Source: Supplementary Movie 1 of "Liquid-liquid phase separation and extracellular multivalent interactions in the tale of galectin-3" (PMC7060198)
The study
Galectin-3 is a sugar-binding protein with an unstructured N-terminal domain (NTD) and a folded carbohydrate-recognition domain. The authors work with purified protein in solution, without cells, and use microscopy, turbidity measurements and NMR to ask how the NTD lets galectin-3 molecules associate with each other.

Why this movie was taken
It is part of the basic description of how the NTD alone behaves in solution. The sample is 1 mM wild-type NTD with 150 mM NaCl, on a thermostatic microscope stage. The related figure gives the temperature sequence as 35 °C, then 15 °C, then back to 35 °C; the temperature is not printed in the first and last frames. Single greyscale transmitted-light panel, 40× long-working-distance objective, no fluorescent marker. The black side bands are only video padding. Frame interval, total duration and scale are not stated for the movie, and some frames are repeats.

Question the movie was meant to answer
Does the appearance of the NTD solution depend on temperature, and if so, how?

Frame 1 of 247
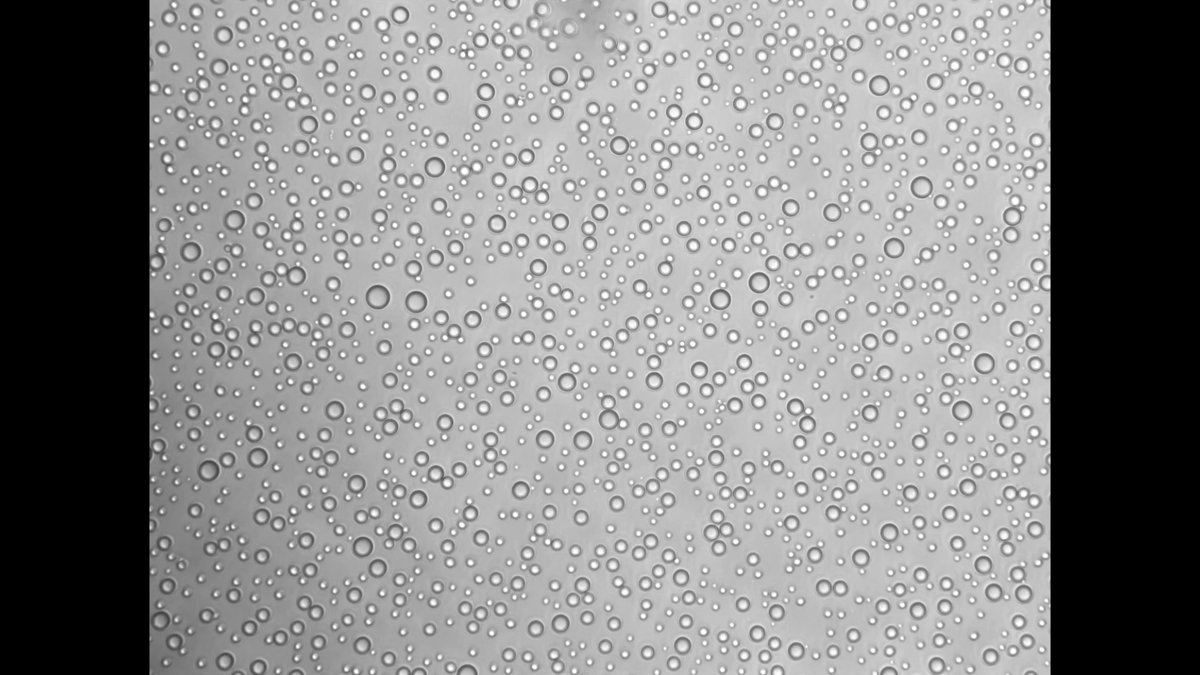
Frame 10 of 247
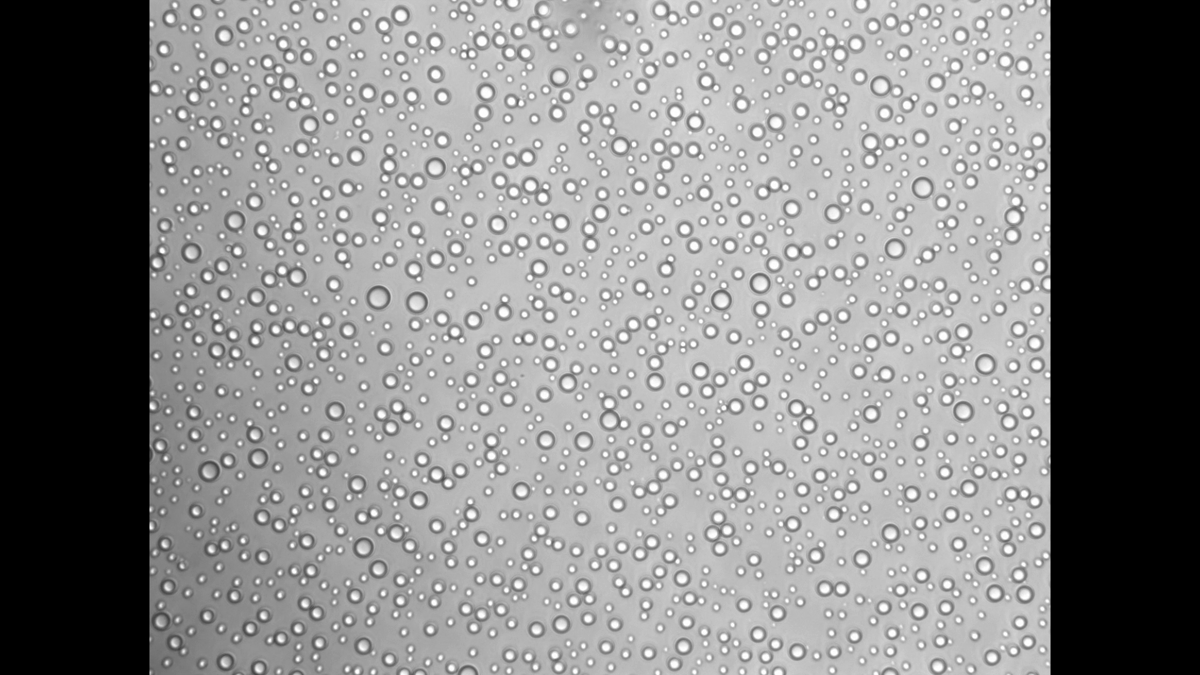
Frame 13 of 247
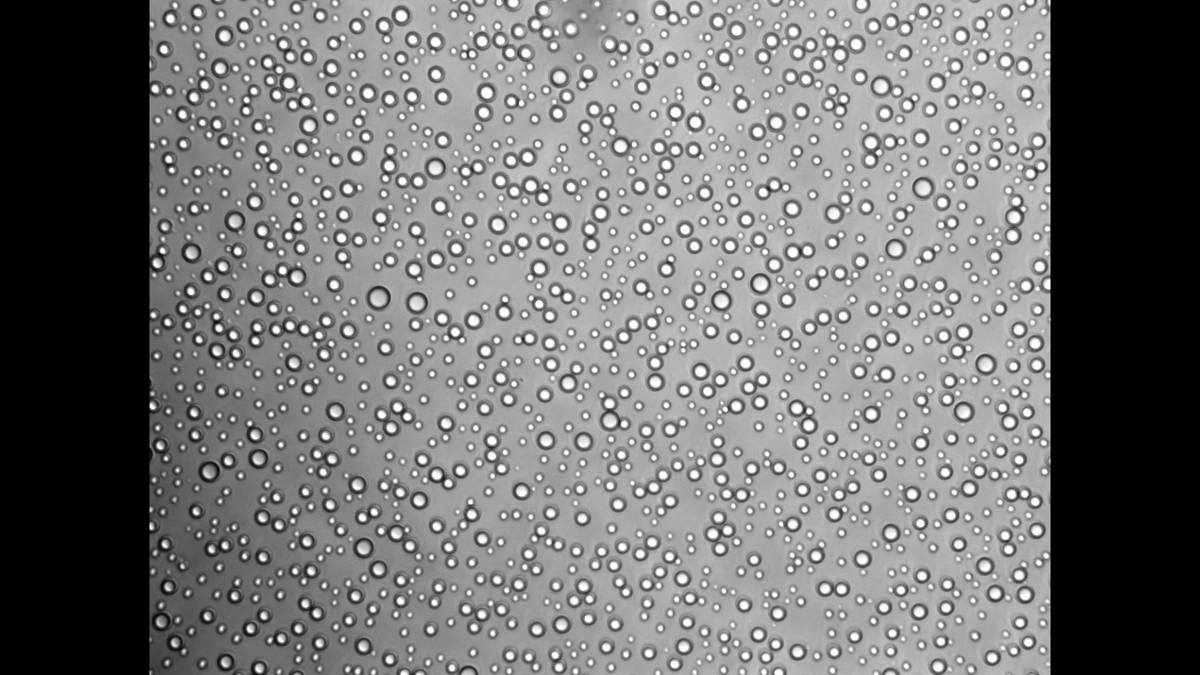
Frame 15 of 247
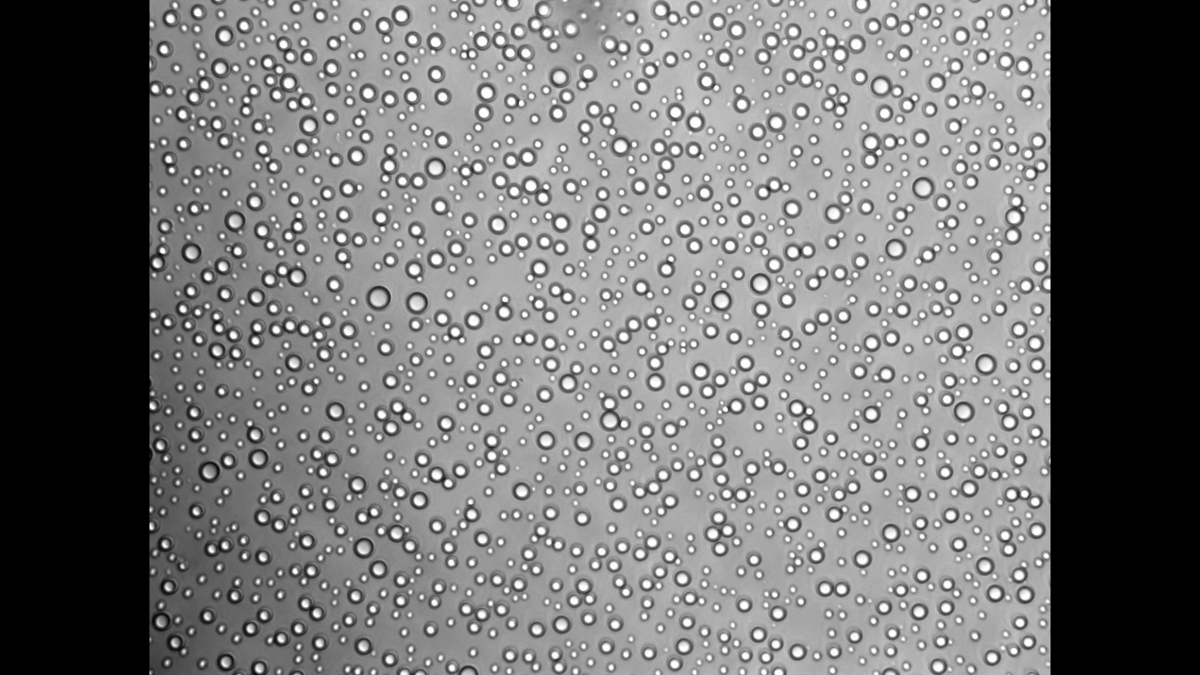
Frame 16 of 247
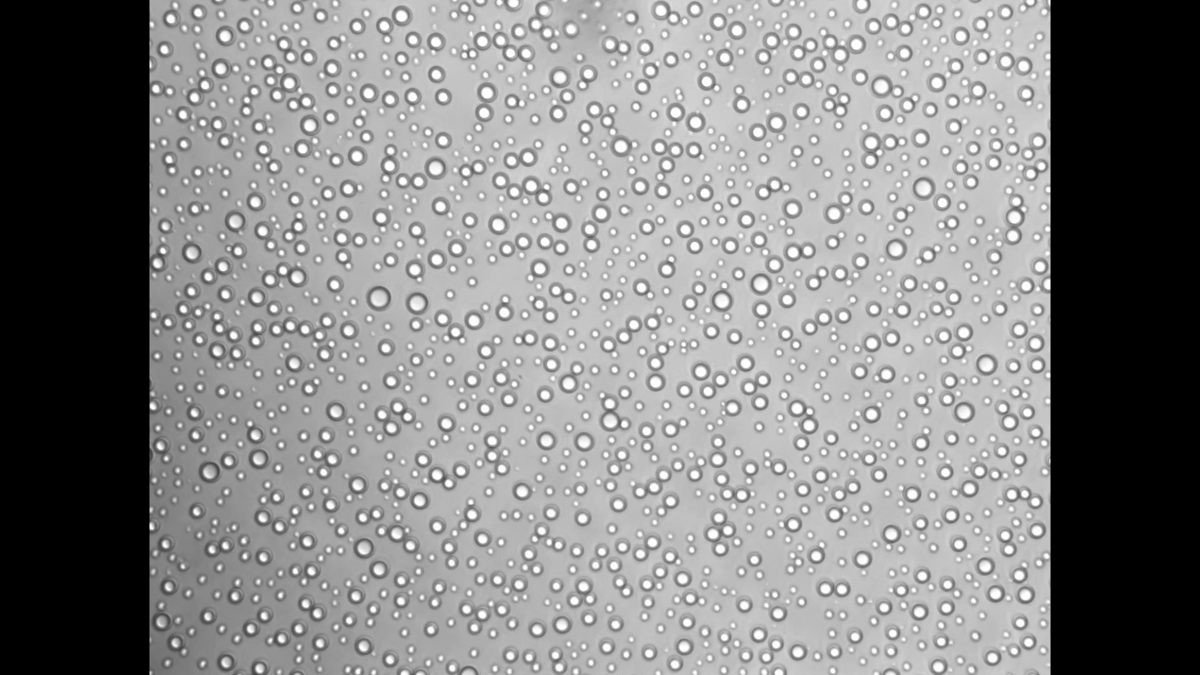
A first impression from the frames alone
Droplets return to their old sites after complete dissolution. After the field clears, the new droplets do not appear at random: the notes matched about 90% of the original sites to a new droplet, against about 5% by chance. The sites of large and small original droplets regrow alike, so position is remembered but size is not. A fully reversible liquid would be expected to forget where its droplets stood. Either NTD left on the glass seeds the new droplets, or fixed surface features held both sets. The cause cannot be decided from this movie.

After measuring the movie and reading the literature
Protein droplets regrow on their old spots
In one chamber of galectin-3 tail protein, about nine in ten droplets dissolved by cooling were replaced on warming by a new droplet at the same spot, formerly bigger ones restarting first, and faint specks marked just under half of those spots while the solution looked clear.

What is missing first: the cause is untested. No movie shows a first condensation on a fresh surface, and none has labelled protein, passivated glass or a refilled chamber. All positive data come from one chamber.

In this chamber, 1 mM galectin-3 N-terminal domain is cooled until its droplets vanish and warmed until they return. New droplets stand where old ones stood. The field shifted and rotated by about 2 degrees at frame 143, so a simple shift misses the match, but 24 of 24 tiles lock on. With one transform, about 1,038 of 1,146 old droplets (90.6%) have a new one within 3 px; shifted controls give 7.5%. Large and small droplets behave alike.

Two things go beyond the first reading. The cold field is not blank: of 800 specks found blind, 75% sit on future sites, against 7% by chance, although only 40% of sites carry one. And old size is remembered at onset: sites of larger droplets restart first (rho 0.76; -0.10 for the neighbouring site). By frame 246, after settling and fusion, this is gone (0.07).

Two causes compete. In the first, fixed surface sites of different strength nucleate droplets each round. For it, 90 of 1,128 regrown sites had no detected predecessor, and large droplets that settled off-site reappear in Movie 2 at only 17% of 139, against 56-62% for on-site ones. In the second, droplets leave residue in proportion to their size. For it, specks mark 46% of reoccupied sites but 17% of new ones; 410 of 423 specks at old droplets regrow, whereas 13 of 136 elsewhere do. A strong fixed site would also be occupied both times, so this does not separate them. I favour fixed sites at about 60%, imprint at about 30%; both may act together. Lingering concentration and a reversed splice fit poorly.

Movie 2 is the same field, with unrelated sizes and 55-60% of sites occupied, chance 8%. It is probably another round, but its order is inferred and four in ten sites are lost. In Movie 3 droplets move too much for a test.

The passages and figures examined, Fig. 2 and Supplementary Fig. 1 included, do not report site memory. The nearest opened paper, PMC13159163, cycles condensates and finds stable transition temperatures, without site maps in the passages read. Reversibility of the phase boundary is not challenged; the practical lesson is that droplet positions and early growth in this chamber are surface-set and should not be read as homogeneous nucleation.

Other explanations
(1) Imprint: each droplet leaves an NTD residue that seeds the next, more for larger droplets (about 30%). For: restart order follows old size (rho 0.76); onset darkness does not predict frame-246 radius within round two (0.09); specks concentrate at old droplets (46% against 17%) and those regrow 410/423. Frame-246 off-site large droplets are found in Movie 2 above chance (16-17% of 139 against 3.5%). Against: on-site droplets score 52-62% on that test (n=341 and 791), valid only if Movie 2 came later; 90 sites regrow without a seen predecessor; speck brightness correlates only weakly with old radius (0.22). A mixture, residue building up on fixed sites, fits too; this movie cannot separate them, since a strong fixed site would also hold a droplet both times.
(2) Lingering local concentration (<2%): many distinct cold images with 3 min equilibration per temperature (that this applies to every movie image is inferred); diffusion would erase micrometre patches.
(3) Reversed splice, same droplets seen twice (about 2%): frame-1 and frame-246 sizes are unrelated (0.07) and the 28% off-site large droplets are missing at frame 1.
(4) Compression ghost or illumination (<1%): the pattern rotated with the chamber, and specks change contrast with focus.
(5) Chance or packing: excluded by shifted controls.

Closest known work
Nearest opened: PMC13159163 (passages): six heating-cooling cycles of RNA or peptide condensates in microdroplets; formation and dissolution temperatures stay constant, and mesoscale clusters are discussed as affecting nucleation. Same: repeated cycles, nucleation. Differs: no map of individual positions in the passages read. PMC9828171 (passages): LCST polyproline keeps a bulk aggregation memory by turbidity hysteresis; not positional. Not opened, abstracts only: PMC11648614 (N-WASP prewetting on lipid bilayers), PMC4726256 (water condensation at micropatterned nucleation sites), PMC12236490 (FUS condensation hysteresis). Nucleation recurring at surface sites is established general knowledge. Left as new: a droplet-by-droplet site map across a cycle for a protein condensate, with cold specks and size-ordered restart; not found in seven title/abstract searches, which is a limited search.

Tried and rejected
Translation-only registration, and affine fits from a poor start, failed because of the 2 degree rotation. A single-scale detector gave 22% overlap at frame 246; the ring detector gives 89% for the smallest droplets, but some of its small rings look false and its r 4-5 px class matches only 33%. Earlier evidence that sites without a frame-1 droplet carry nearly equal cold signal (0.69 against 0.84) is withdrawn as support: it used a local maximum and one detector; the stricter count gives 17% against 46% with a speck. Fading of specks as slow dissolution: rejected in favour of focus drift, since off-site specks fade in step. Movie 3 site memory: low-power test, no claim. 'Size is not remembered': rejected for onset, accepted for final size.

